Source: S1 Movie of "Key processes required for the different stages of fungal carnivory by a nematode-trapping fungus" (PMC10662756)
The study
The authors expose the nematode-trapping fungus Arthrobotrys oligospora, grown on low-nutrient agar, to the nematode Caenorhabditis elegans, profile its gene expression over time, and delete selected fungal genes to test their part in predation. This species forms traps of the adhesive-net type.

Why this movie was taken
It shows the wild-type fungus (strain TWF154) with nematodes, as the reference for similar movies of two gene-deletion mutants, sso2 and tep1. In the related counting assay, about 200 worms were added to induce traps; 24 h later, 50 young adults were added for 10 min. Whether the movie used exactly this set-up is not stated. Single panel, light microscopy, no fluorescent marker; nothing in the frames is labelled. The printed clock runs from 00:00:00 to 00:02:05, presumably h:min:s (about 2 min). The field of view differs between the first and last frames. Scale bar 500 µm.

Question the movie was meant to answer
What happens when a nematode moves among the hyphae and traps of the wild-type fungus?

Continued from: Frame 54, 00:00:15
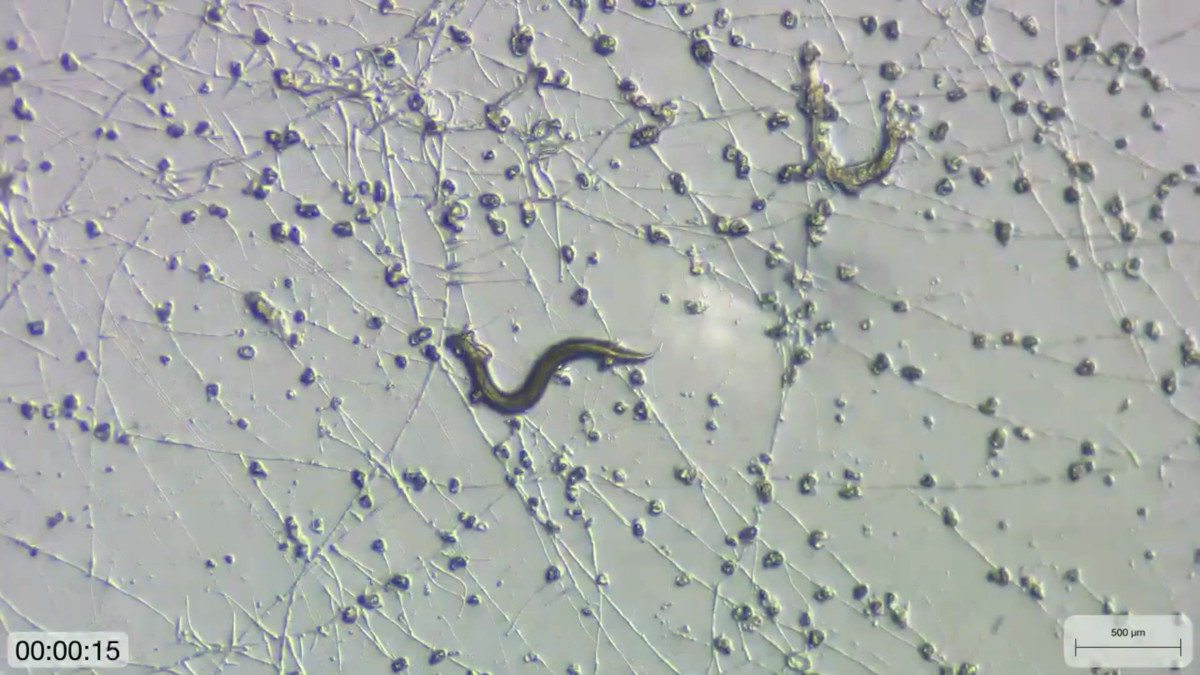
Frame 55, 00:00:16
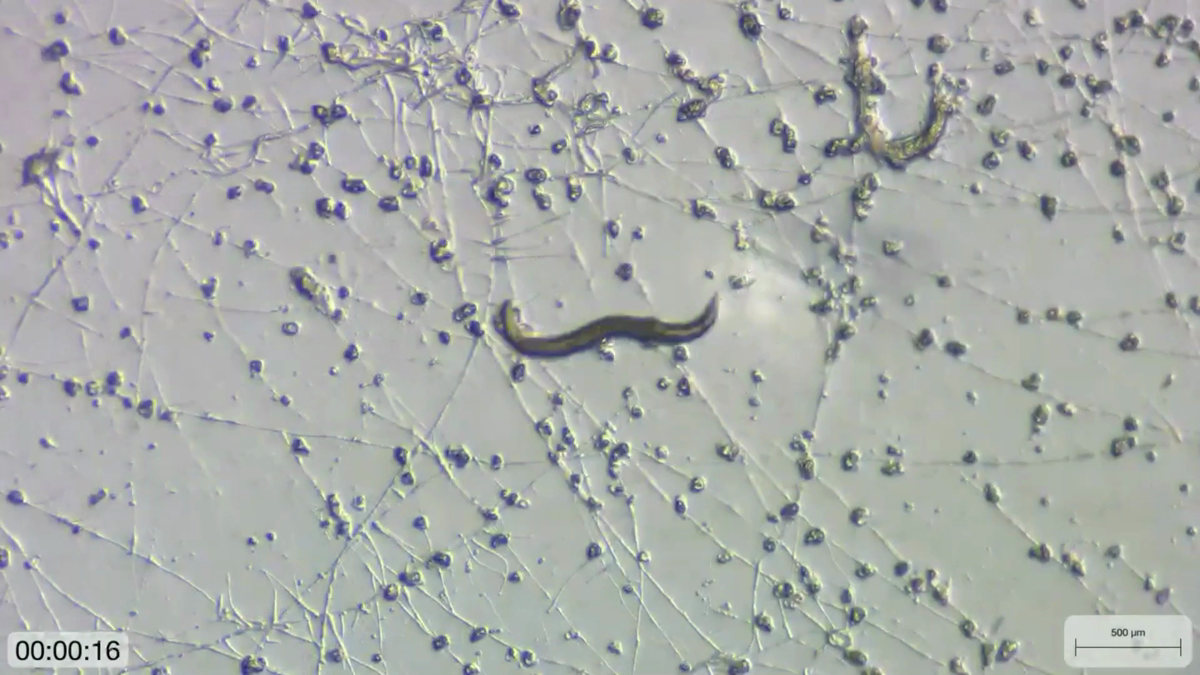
The worm has switched from forward pushing to lashing, and the trap group still holds its head. Relative to fixed traps, the midbody and tail sweep about 0.15-0.2 mm sideways in roughly a second and the deep front bend flattens, while the head shifts less than 0.1 mm. A freely crawling worm slides along its own track, so this sideways sweep fits body-wall muscles working against a fixed point, probably traps glued to the head cuticle.

The tail also moves back by nearly 0.1 mm, lengthening the head-to-tail distance slightly to about 1 mm. That could be a backward pull or the buckled body springing open, so the decisive reversal test remains incomplete, although a mere obstacle looks less likely.

Grip is uneven: the front flank swings clear of a trap it had been touching, which stays in place. The head traps do not visibly shift either, so the anchoring hyphae are not yielding.

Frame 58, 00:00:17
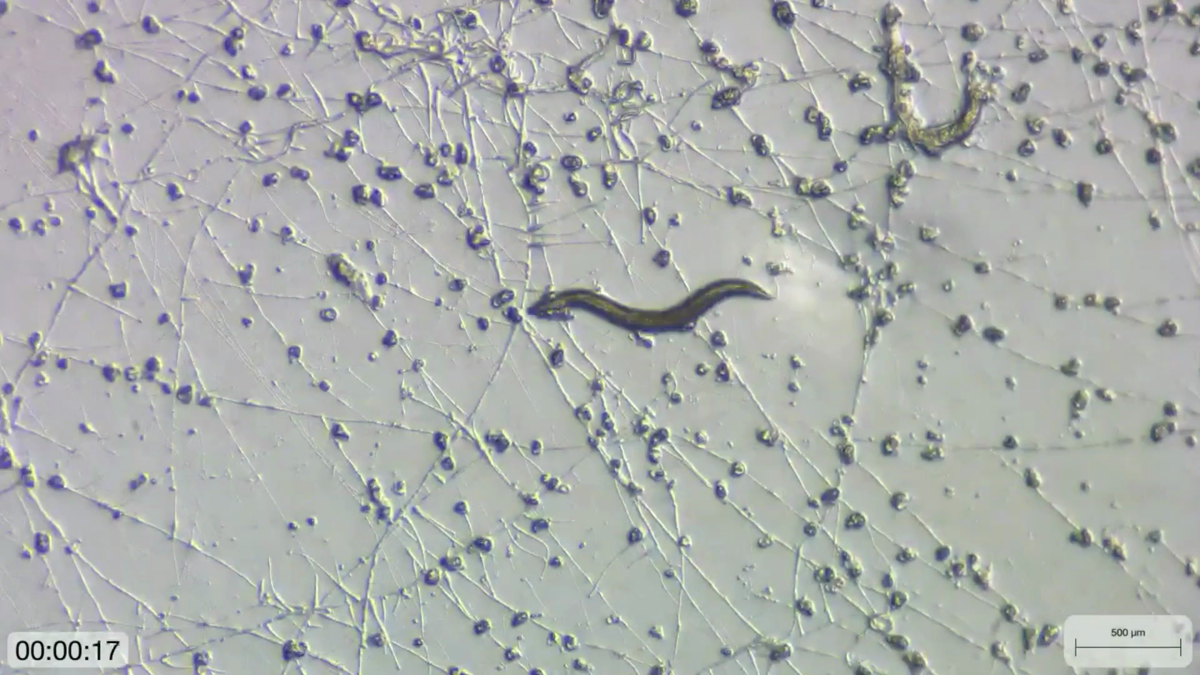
The captured worm has thrown its body into the opposite set of bends, yet the traps still hold it by the head. Relative to fixed traps, the rear half sweeps about 0.15-0.2 mm sideways and the front bend flips over, while the head swings about 0.1 mm and stays in the same trap group. A wave that reverses with so little travel fits thrashing on a tether: the muscles contract normally, but adhesion probably stops the force from becoming forward progress.

The tail also moves back by about 0.1 mm, lengthening the head-to-tail distance to nearly 1.15 mm, close to full body length. The head remains at the traps, which do not visibly shift, so glue fits better than a simple obstacle. However, unbending explains much of that stretch, and the change appears as one refocused jump, so a sustained backward pull is still unproven. A lump stays against the flank just behind the head tip, so the grip may be there, leaving the tip free to swing.

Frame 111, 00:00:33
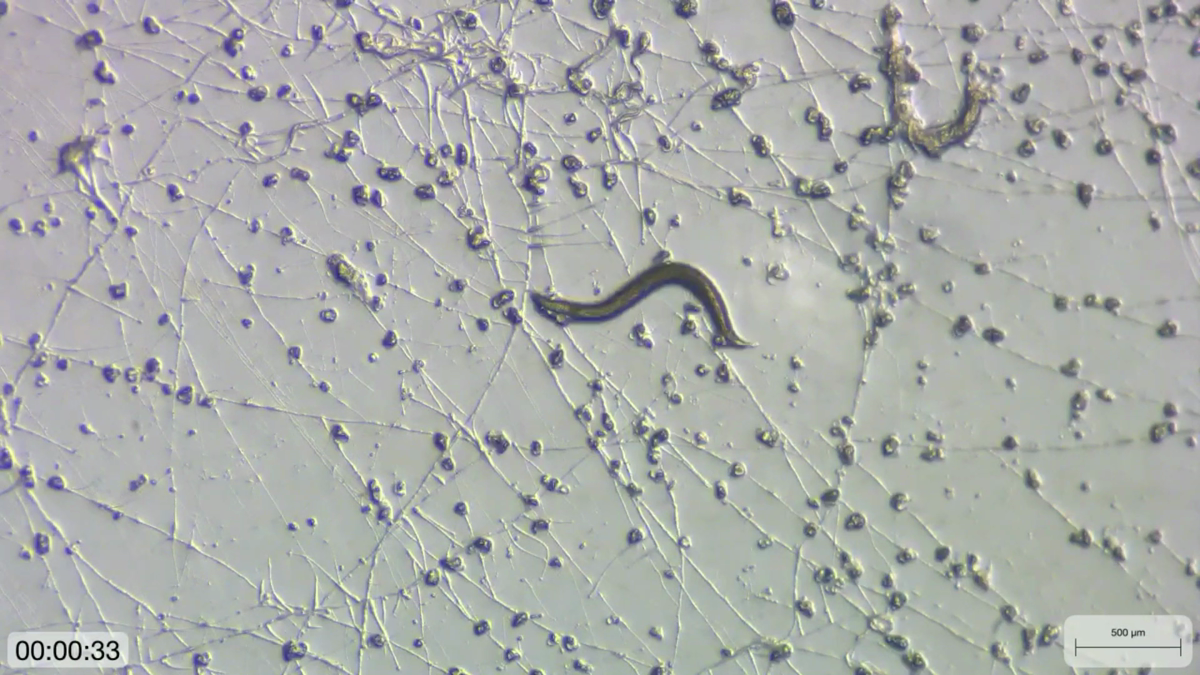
The traps have now held the worm's front end through about 16 more seconds of vigorous struggle, making adhesion much likelier than a blocked path. The neck stays across the same trap cluster while the head tip, free beyond it, flicks to either side. The front bend reverses every second or two, even from 00:22 to 00:27 when the worm lies almost fully extended (head to tail about 1.15 mm), so that stretch is continued undulation rather than one long backward pull. The centre of the body moves only about 0.01-0.04 mm/s after 00:18, against about 0.2 mm/s when free.

The worm then coils tighter and its tail sweeps about 0.4 mm sideways between 00:30 and 00:33. Its neuromuscular system clearly still works, so the hold is probably mechanical, by glue and anchored hyphae, rather than paralysis. The mid-body bend now presses against another trap, while traps touched earlier stay behind, so only the front attachment has proved lasting.

A second prey animal has appeared. From 00:18 a thread roughly 0.2 mm long wriggles beside the adult's tail while one part of it stays at a small trap. It is probably a young larva, and that trap is probably holding it.

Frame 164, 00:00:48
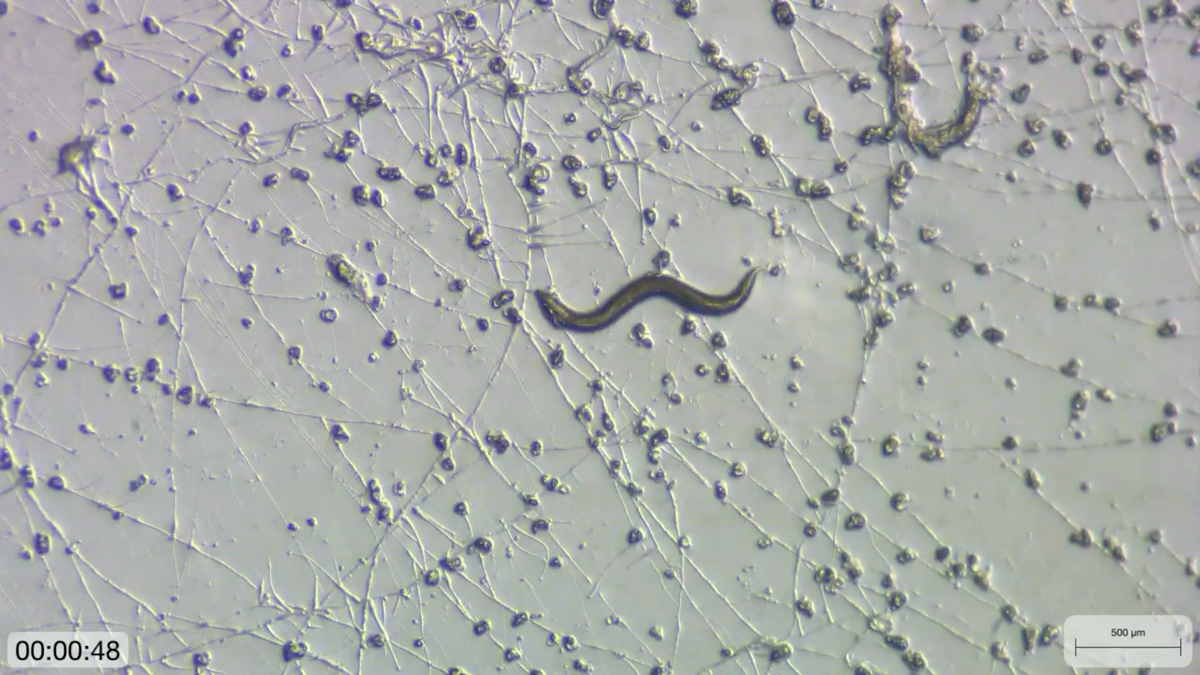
The wild-type traps keep their hold on the adult for another 15 seconds, while it struggles without a break and gains no ground. The neck stays across the same trap cluster, and the front bend flips every one to two seconds throughout, with no slow stretch that would suggest fatigue. The tail swings roughly 0.35 mm sideways over the last ten seconds. Extra contacts are not accumulating: the midbody leaves the trap it pressed at 00:33, touches others and leaves those too.

The larva, by contrast, gets loose. It reaches out from its small trap at 00:37-00:39 and by 00:40 is clear of it, lying against the adult's tail. A thread that is probably the same larva then lies along the adult's flank at 00:41-00:45, farther forward each time it is clear, and by 00:47 sits at the midbody; it may be crawling there or being dragged. At 00:48 the flank brings it against the single trap above the midbody. A trap that held a larva for about 20 seconds therefore did not keep it, so wild-type adhesion can fail, probably where contact is small.

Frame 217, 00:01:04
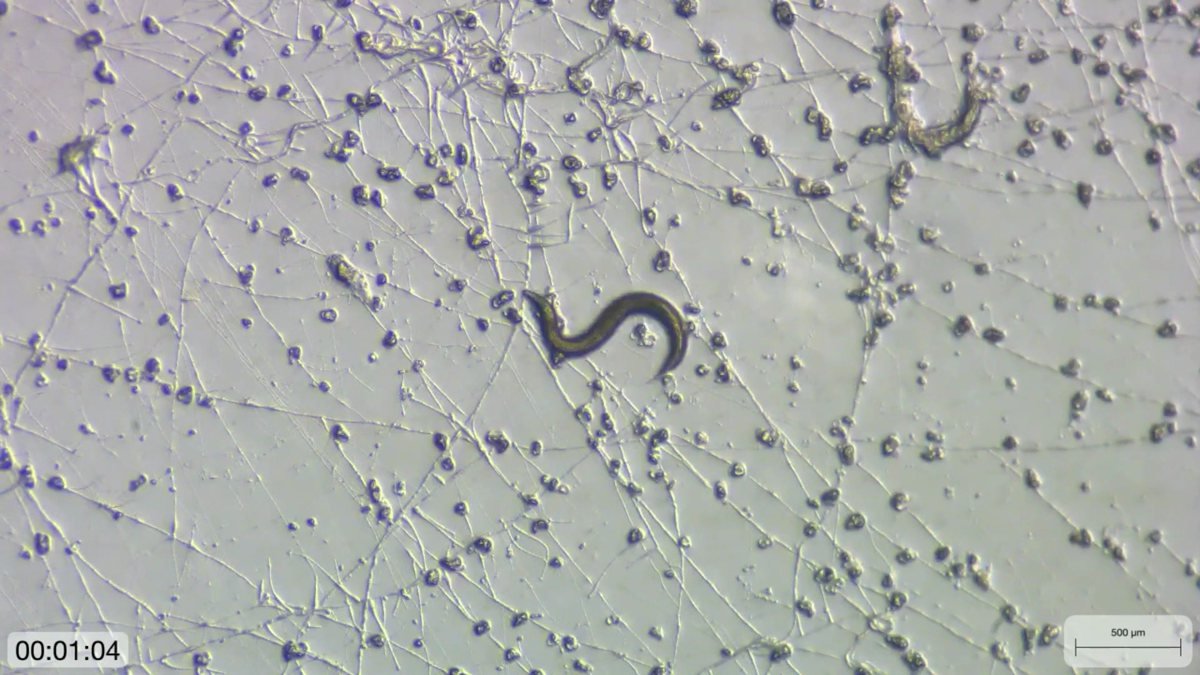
The worm now thrashes in much wider sweeps, and the wild-type traps still hold its front end after nearly 55 seconds. Its body pivots around that attachment: from 00:51 to 00:57 the tail swings roughly 0.9 mm to within 0.45 mm of the head, then between 00:59 and 01:02 it sweeps about 0.85 mm to the opposite side. The neck stays across the same trap cluster while the head tip swings freely around it, at 00:56 and 01:00 reaching toward a neighbouring pair of traps about 0.1 mm farther on. A merely blocked animal, with its rear this free, could have turned away, so adhesion is now the much better explanation.

The fungus also seems to have caught the larva. When the adult's flank moves off the trap above the midbody at 00:49, the thread stays behind with one end fixed to the trap and about 0.1 mm hanging free. It curls at 00:50-00:52, is folded against the trap by 00:55, and is still there at 01:04 although the adult's body and tail brush that trap between 00:53 and 00:60. The same single trap thus probably holds a larva but not a strong adult.

Where the tail swept near the head, a thin hypha probably stays bent aside, so loose filaments may yield while the front trap cluster does not visibly shift.

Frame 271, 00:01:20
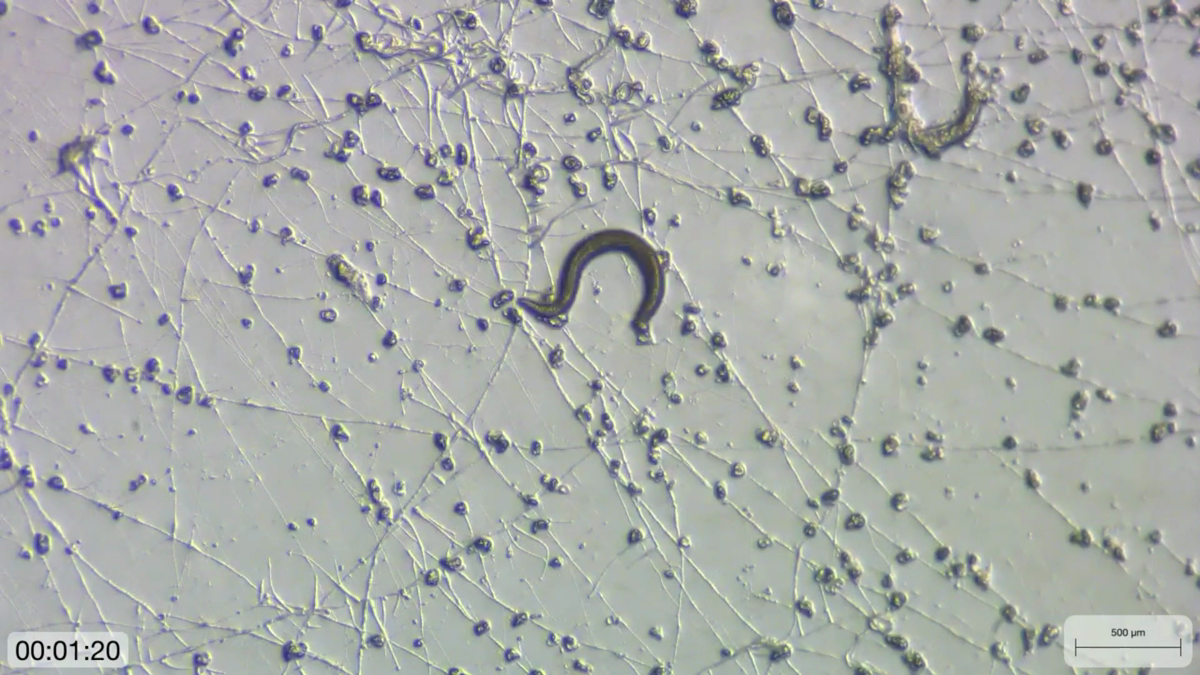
The trap network has probably gained a second hold on the worm, now near the tail. At 01:10 the tail still swings free; at 01:12 its tip lies beside the isolated trap it had curled around at 01:04, and by 01:13 the tail is on it. From then on the body just ahead of the tail tip stays at that trap, while the thin tip beyond it still flexes, and the body between the two ends flips from an arch to the opposite bend and back, its peak travelling about 0.9 mm. Muscles are still contracting strongly, but pinning at both ends turns their force into buckling and cuts the worm's leverage. One trap may therefore suffice for an adult if it meets the cuticle well.

The front hold gives without breaking. From 01:13 to 01:18 the head is drawn back until its tip lies on the trap cluster or just to the far side of it, and by 01:20 the tip pokes out beyond the cluster again. The glue may stretch, or the neck may slide over the traps. The rough lump behind the head is this same anchored cluster: it keeps its place on the agar as the flank moves. Eight seconds is short, and the tail could still break away.

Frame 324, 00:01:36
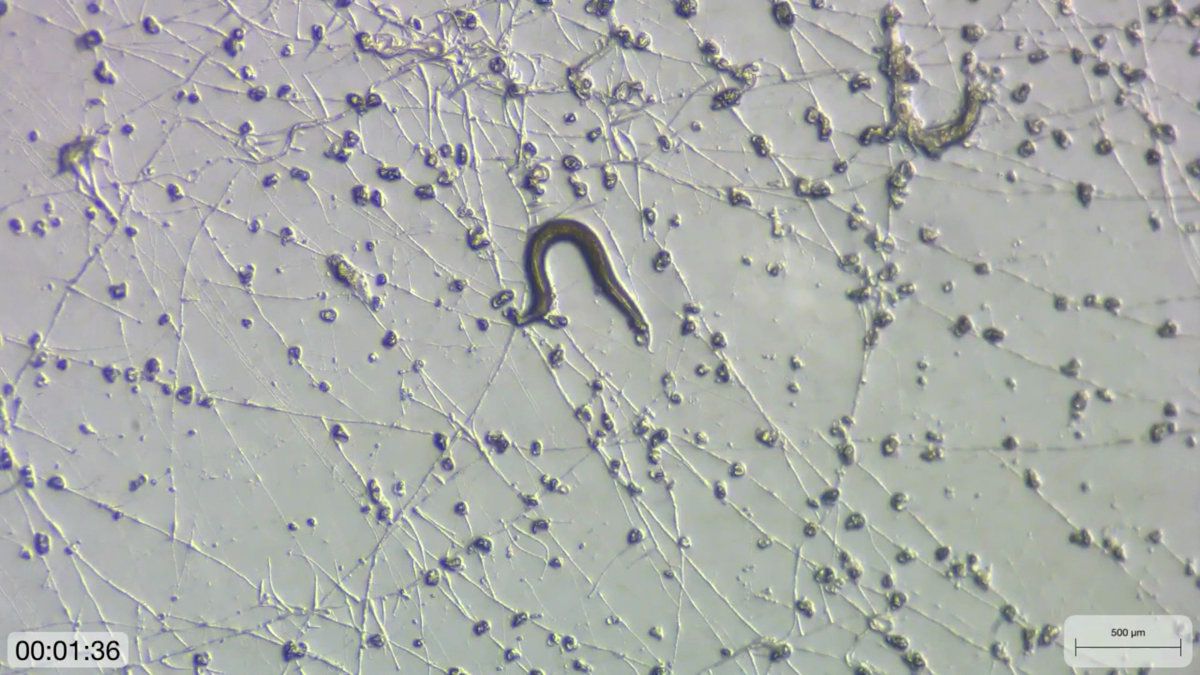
The second hold has lasted, so the worm is now probably tethered at both ends and its muscles mostly work against the fungus. Through about 24 seconds of tail contact the tail stays at its trap, and the neck stays across the front cluster while the head tip swings around it. Head and tail remain only 0.6-0.65 mm apart, about half the body length, so the slack between them has to buckle.

The buckling is a crawling wave going nowhere. A new bend forms behind the head at about 01:24, 01:30 and 01:35; the first two of these bends can be followed as the crest of the arch moves from the head side toward the tail by about 0.4 mm over roughly five seconds, before the next one replaces it. In C. elegans bends that pass from head to tail drive forward movement, so the worm is probably still trying to crawl forward and is neither paralysed nor pulling steadily backward. No flip to the opposite side is seen in this interval.

The trap beside the rear flank, which carries the probable larva, is pressed out of shape several times but does not grip the adult, so capture remains selective.

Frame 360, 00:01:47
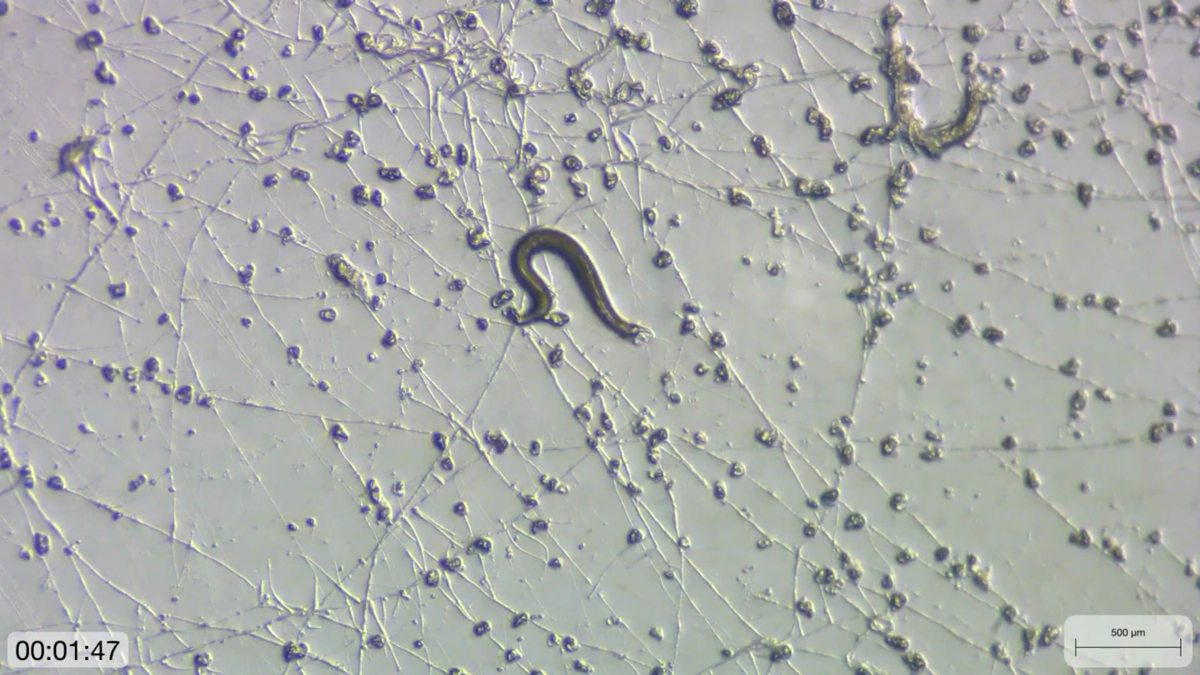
The fungus now very probably has the worm tethered at both ends, because even a full reversal of its body bends breaks neither hold. The broad arch collapses from about 01:38, and by 01:40-01:42 the middle and rear body loop to the opposite side, with the outermost bend shifting by roughly 0.8-0.9 mm. The body arches back to the original side by 01:43, and a fresh tall arch stands near the head by 01:46-01:47. Meanwhile the neck stays across the front cluster, and the tail stays on its trap, now some 35 seconds after first contact.

The rear body swings right around the tail tip, approaching it first from one side and then the other. The tail trap goes with it: its bright loop turns to the other side of the tail and shifts by about 0.05 mm at 01:41-01:42, then returns by 01:46. An obstacle would be left behind, so a trap that is dragged and twisted by the tail is good evidence that the two are stuck together. The front cluster does not visibly shift, so its anchoring takes the load more rigidly.

This flip shows that neuromuscular drive remains strong. The sweep brushes a trap below the midbody without gaining a lasting third hold, so capture still depends on only a few contacts.

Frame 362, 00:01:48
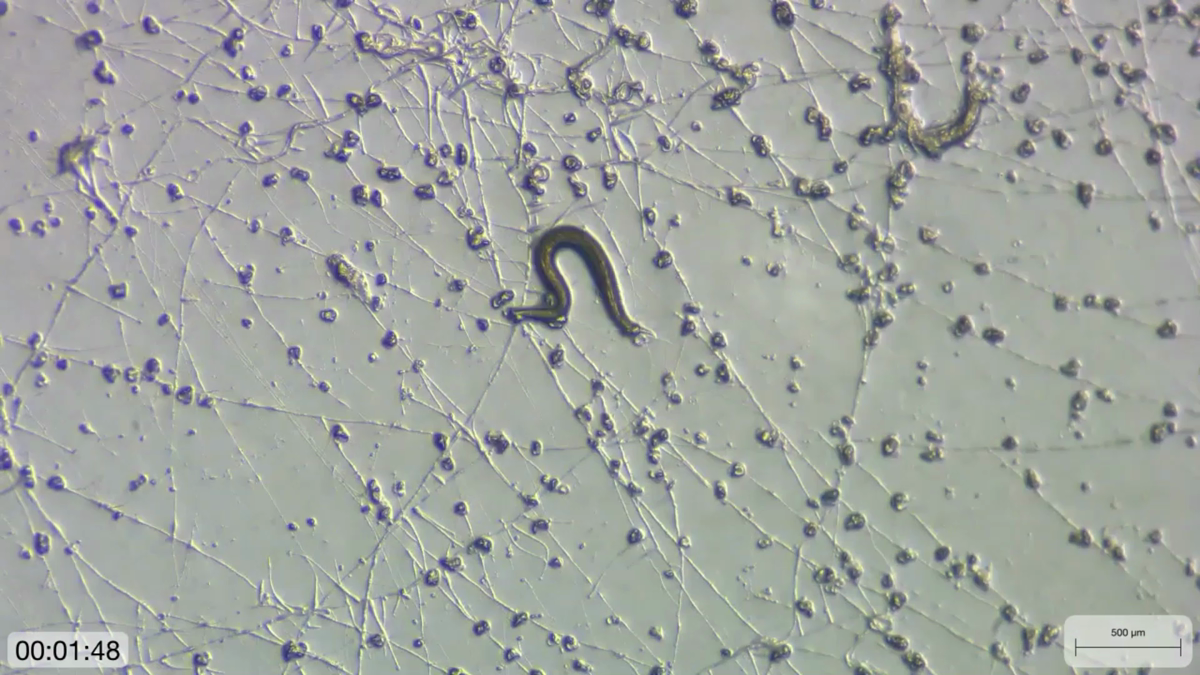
The trapped worm is still working against both holds, and neither has given way. Over about a second, the front half of its arched body shifts by roughly 0.1 mm toward the tail trap, while head and tail each stay within about 0.05 mm of their places. The front 0.2-0.25 mm, previously curved, is now a straight, narrow segment lying across the trap cluster, with its tip at the neighbouring traps beyond and a sharp kink at the cluster's far side.

The likely cause is the same body wave as before: the crest is moving tailward and draws the flank away, while the neck cannot follow because it is stuck to the cluster. A kink exactly at these traps, which again do not move, fits a grip on the neck rather than at the very tip, though the body could simply be bending around them. The narrowness may be just the tapered head region, so tension is inferred. As the flank swings aside, it uncovers part of the cluster without dragging it along.

